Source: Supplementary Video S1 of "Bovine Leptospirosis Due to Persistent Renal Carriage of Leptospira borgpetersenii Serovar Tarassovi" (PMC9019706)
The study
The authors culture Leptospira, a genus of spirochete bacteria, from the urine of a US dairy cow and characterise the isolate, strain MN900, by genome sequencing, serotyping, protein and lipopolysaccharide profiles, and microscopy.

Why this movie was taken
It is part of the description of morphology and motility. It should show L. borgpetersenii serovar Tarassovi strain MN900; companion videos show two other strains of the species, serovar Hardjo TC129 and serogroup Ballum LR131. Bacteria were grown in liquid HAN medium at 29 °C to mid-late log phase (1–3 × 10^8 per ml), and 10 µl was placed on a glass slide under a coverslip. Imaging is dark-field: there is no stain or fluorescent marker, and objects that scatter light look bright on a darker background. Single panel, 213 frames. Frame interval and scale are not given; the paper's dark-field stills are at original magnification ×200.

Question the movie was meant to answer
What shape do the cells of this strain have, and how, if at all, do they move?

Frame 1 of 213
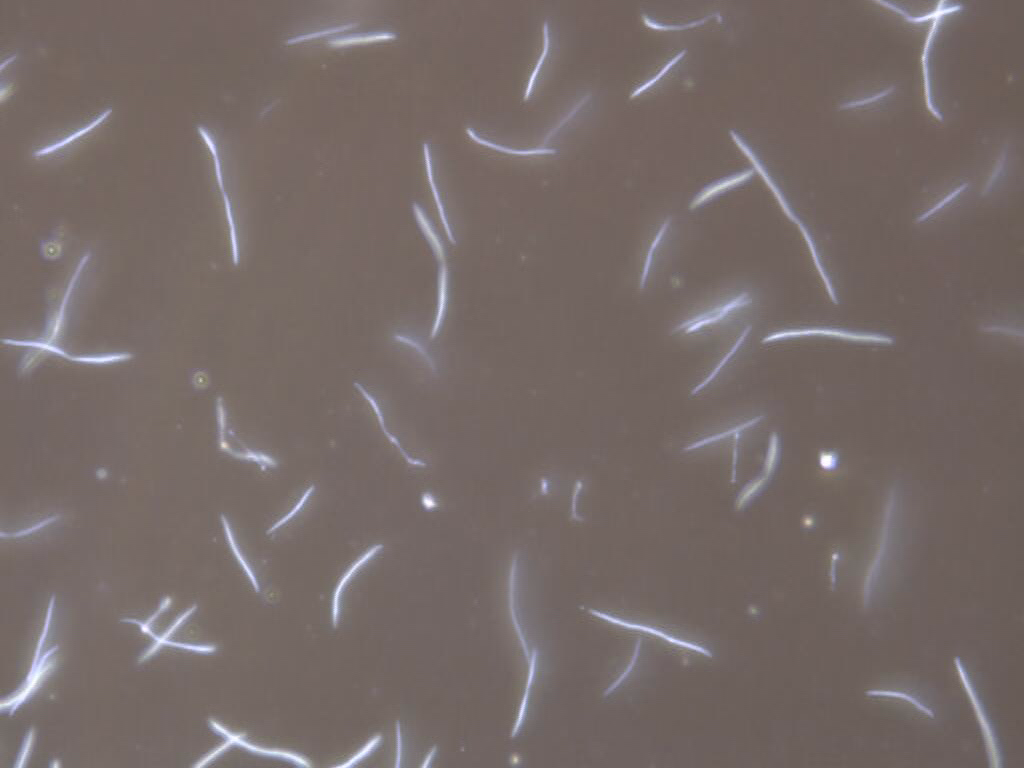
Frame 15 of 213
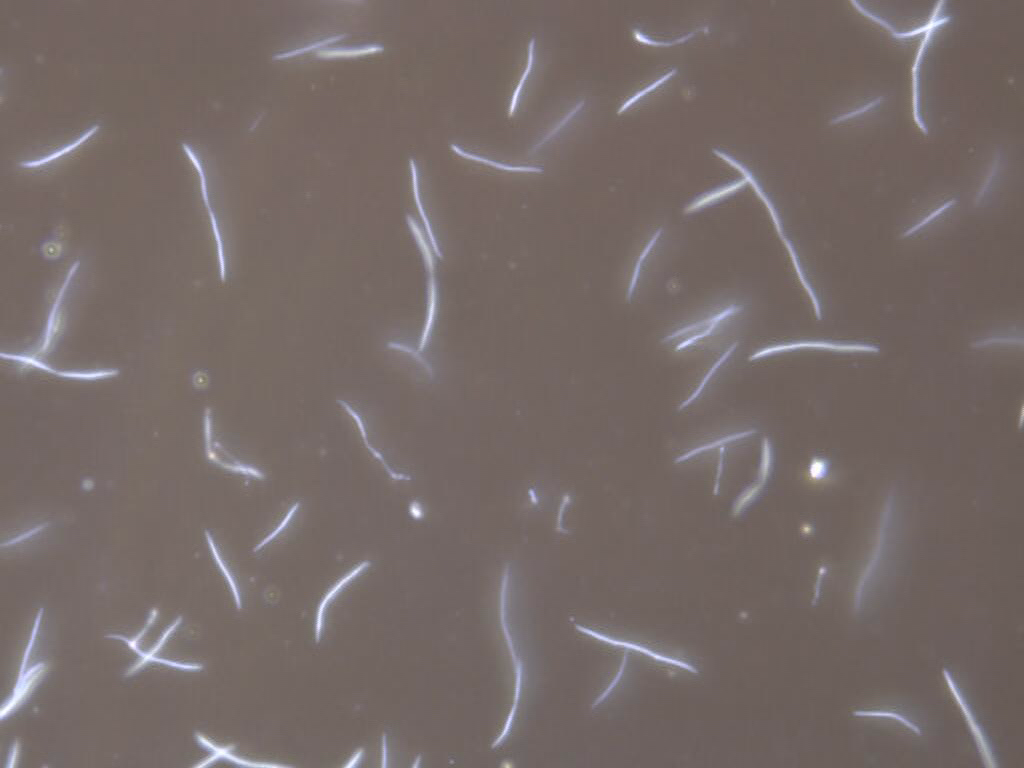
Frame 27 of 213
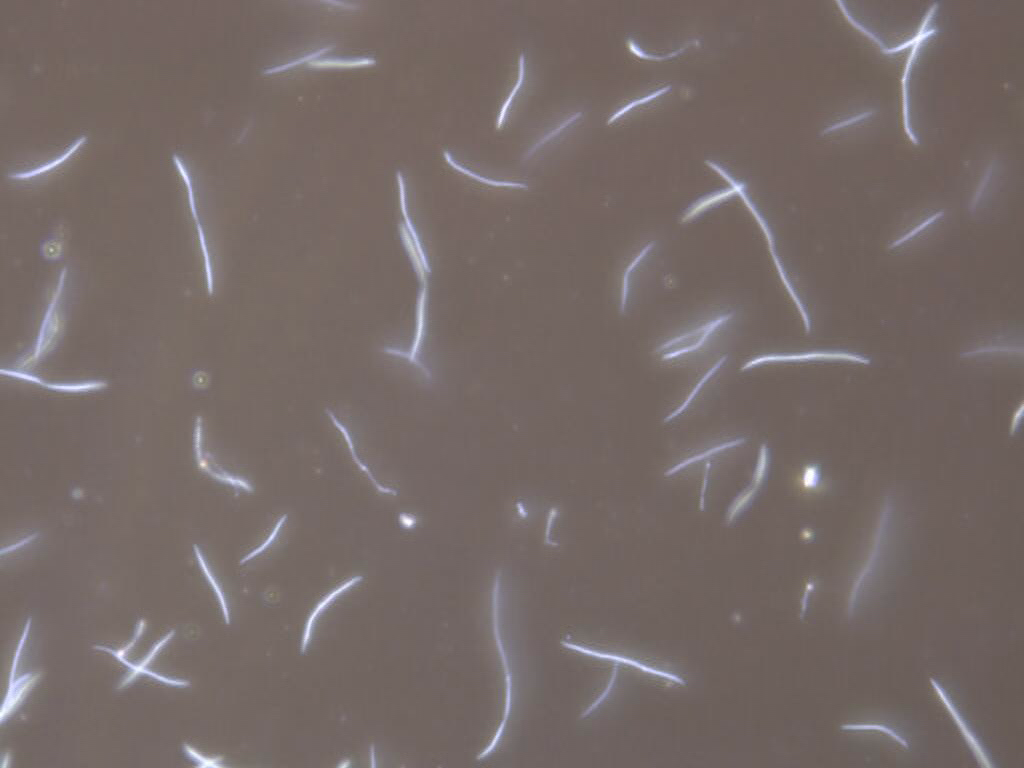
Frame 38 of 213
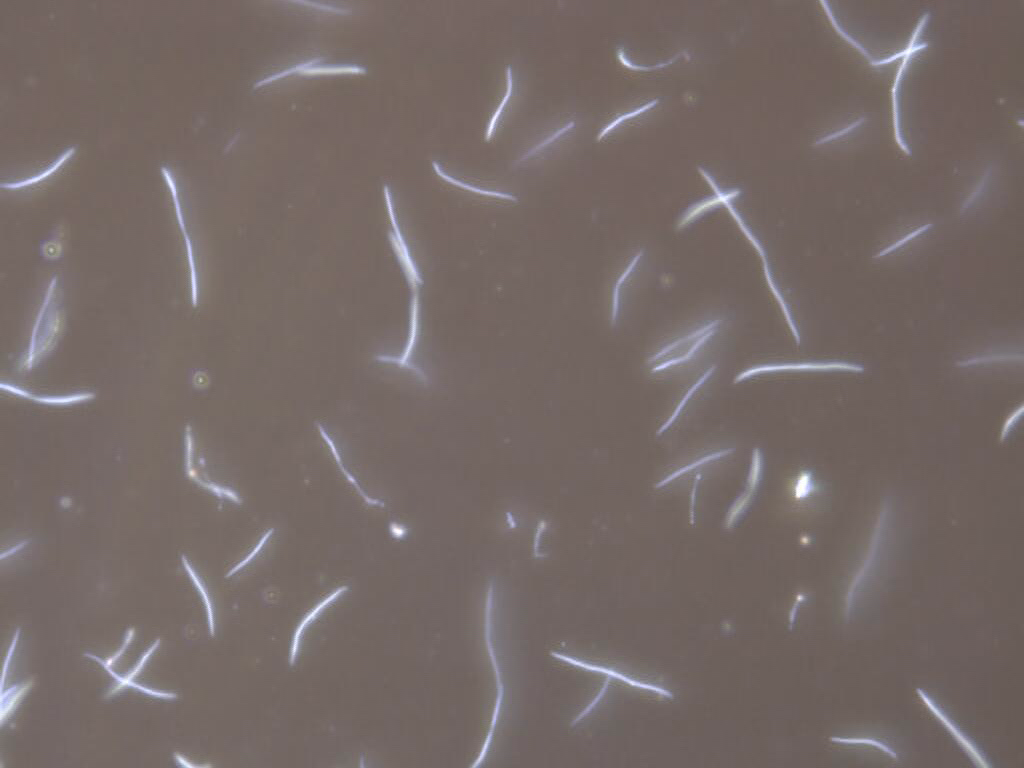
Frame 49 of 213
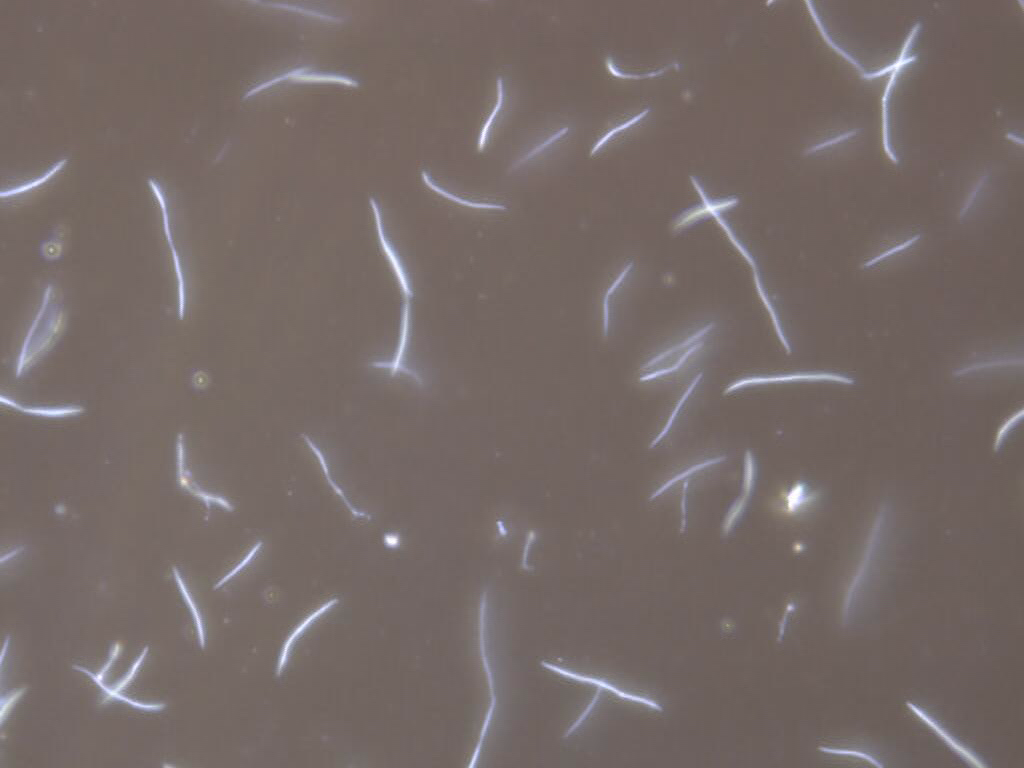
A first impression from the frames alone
No convincing flagellar output in an intact-looking, mostly hookless population. Seen: cells of every orientation share one drift, none advances along its own axis, most ends are straight, and outlines change only over tens of frames. Established: leptospires normally swim by gyrating hooked or spiral ends, and motor or flagellar-filament mutants can be straight and nonmotile. Inference: this isolate or this preparation may have silent motors or altered flagella. Dead, cold or energy-depleted cells, or a mixed culture, would look the same, and gyration faster than the unknown frame interval could be missed. The companion films show whirling ends, so this difference is the main thing to follow up.

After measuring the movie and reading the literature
Straight-ended cow Leptospira whose ends do not whirl
In this one film the tracked cells of the cow isolate barely change shape from frame to frame, whereas most tracked cells of two other strains whirl their ends; the paper already reports the weak motility and missing hooks.

Leptospires normally bend their ends into hooks or spirals with periplasmic flagella and gyrate them (background in PMC4820103). The first reader saw no such activity in MN900. What cannot be tested here is why: there is no viability, soft-agar, flagellar or gene test, and only one MN900 film.

The lack of activity is real within that film. After removing a steady drift of about 1 px per frame on each axis, I followed 46 elongated tracks, at least 27 distinct objects, in the first 200 frames. Their median one-frame shape change is 0.006, against about 0.05 in strains TC129 and LR131; none of the 46 reaches the tenth percentile of either strain. Random tracked cells show it directly: fixed outlines in MN900, ends flipping between hook, S and straight every few frames in the other films.

The difference survives several checks. It holds for isolated objects alone (AUC 0.99) and nearly so after adding noise at the control level (2 of 46 above the control tenth percentile). It holds with or without downsampling for apparent size. MN900 also changes less over twenty frames than the other strains do in one, by medians, which makes a frame-rate artefact unlikely.

Some results limit the claim. About one control track in twelve (9 of 103, 10 of 133) is as quiet as the liveliest MN900 track. My static end-offset index barely separates the films, so missing hooks rest on sight of the film and of Fig. 6, not a count. Net translation is small in all three films, and a diffusion test cannot exclude slow active motion.

A stable strain trait is likelier than one poor slide, because the authors report the same form at 29 and 37 °C and a still image shows it too. Straight ends, a preserved helix and poor motility also resemble fliM, fcpA and fcpB mutants. That is resemblance only; silent motors, altered filaments and sick cells stay unseparated.

None of this is a discovery. The source abstract states that MN900 is less motile and lacks hooks, and the results cite these videos for it. A spontaneous non-motile, straight isolate of another species was traced to fliM earlier. The addition here is a measurement with artefact checks. Comparing MN900's flagellar genes with motile Tarassovi strains is the cheapest next step.

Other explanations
1. Dead, cold or energy-depleted preparation: about 17%. For: no viability assay; some bent, jointed or degraded objects. Against: reported log-phase culture, same form in a separate still and at two temperatures. Not excluded for this film.

2. Motility lost during culture after isolation, or mixed culture: about 10%. For: no motility observation on fresh isolate found in the passages read. Against a mixture: 0 of 46 tracks reach the control 10th percentile.

3. Frame rate, magnification, noise or crowding: about 3%. Against: the main median over 20 frames is below the control medians over one; the gap survives with and without downsampling, in isolated objects, and with noise added at control level. Frame rates and scales remain unknown.

4. A trait of serovar Tarassovi rather than a lesion: not separable from the best explanation. MN900 clusters tightly with other Tarassovi genomes; I found no motility film of another Tarassovi strain.

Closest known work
Nearest: PMC9019706 (opened), the source paper: same strain, film and qualitative conclusion. Left as new is only a measurement and artefact checks.

PMC4820103 (opened): spontaneous non-motile L. interrogans from a sick dog; straight, hookless, still helical; about 2% of cells with a small hook and slow sporadic rotation; fliM deletion, complemented. Same look; different species and host, known cause.

PMC5892894 (opened): L. biflexa fcpA mutant; ends lose curvature, helix kept, slower, straight purified flagella. Laboratory mutant.

PMC5953323 (opened): L. biflexa fcpB mutant; straight cells lacking hooks, reduced motility. Laboratory mutant.

PMC7065911 (not opened, abstract seen in search): asymmetric flagellar sheath and curvature; mechanism only.

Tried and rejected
Failed or weak: the first combined script returned nothing; hand-picked strips missed most cells, replaced by random tracked cells. Axial advance was rejected as main evidence, since controls also advance little. Diffusion anisotropy was inconclusive. The end/middle ratio did not localise activity. The end-offset index did not give a usable hook count. Apparent cell length was not compared, because scales are unknown and cells look similar in size in Fig. 6A-C.

Added in this revision: isolated-object subset, noise matching, distinct-object count, end-jitter test, Table S2 and a look at frames 200-213.

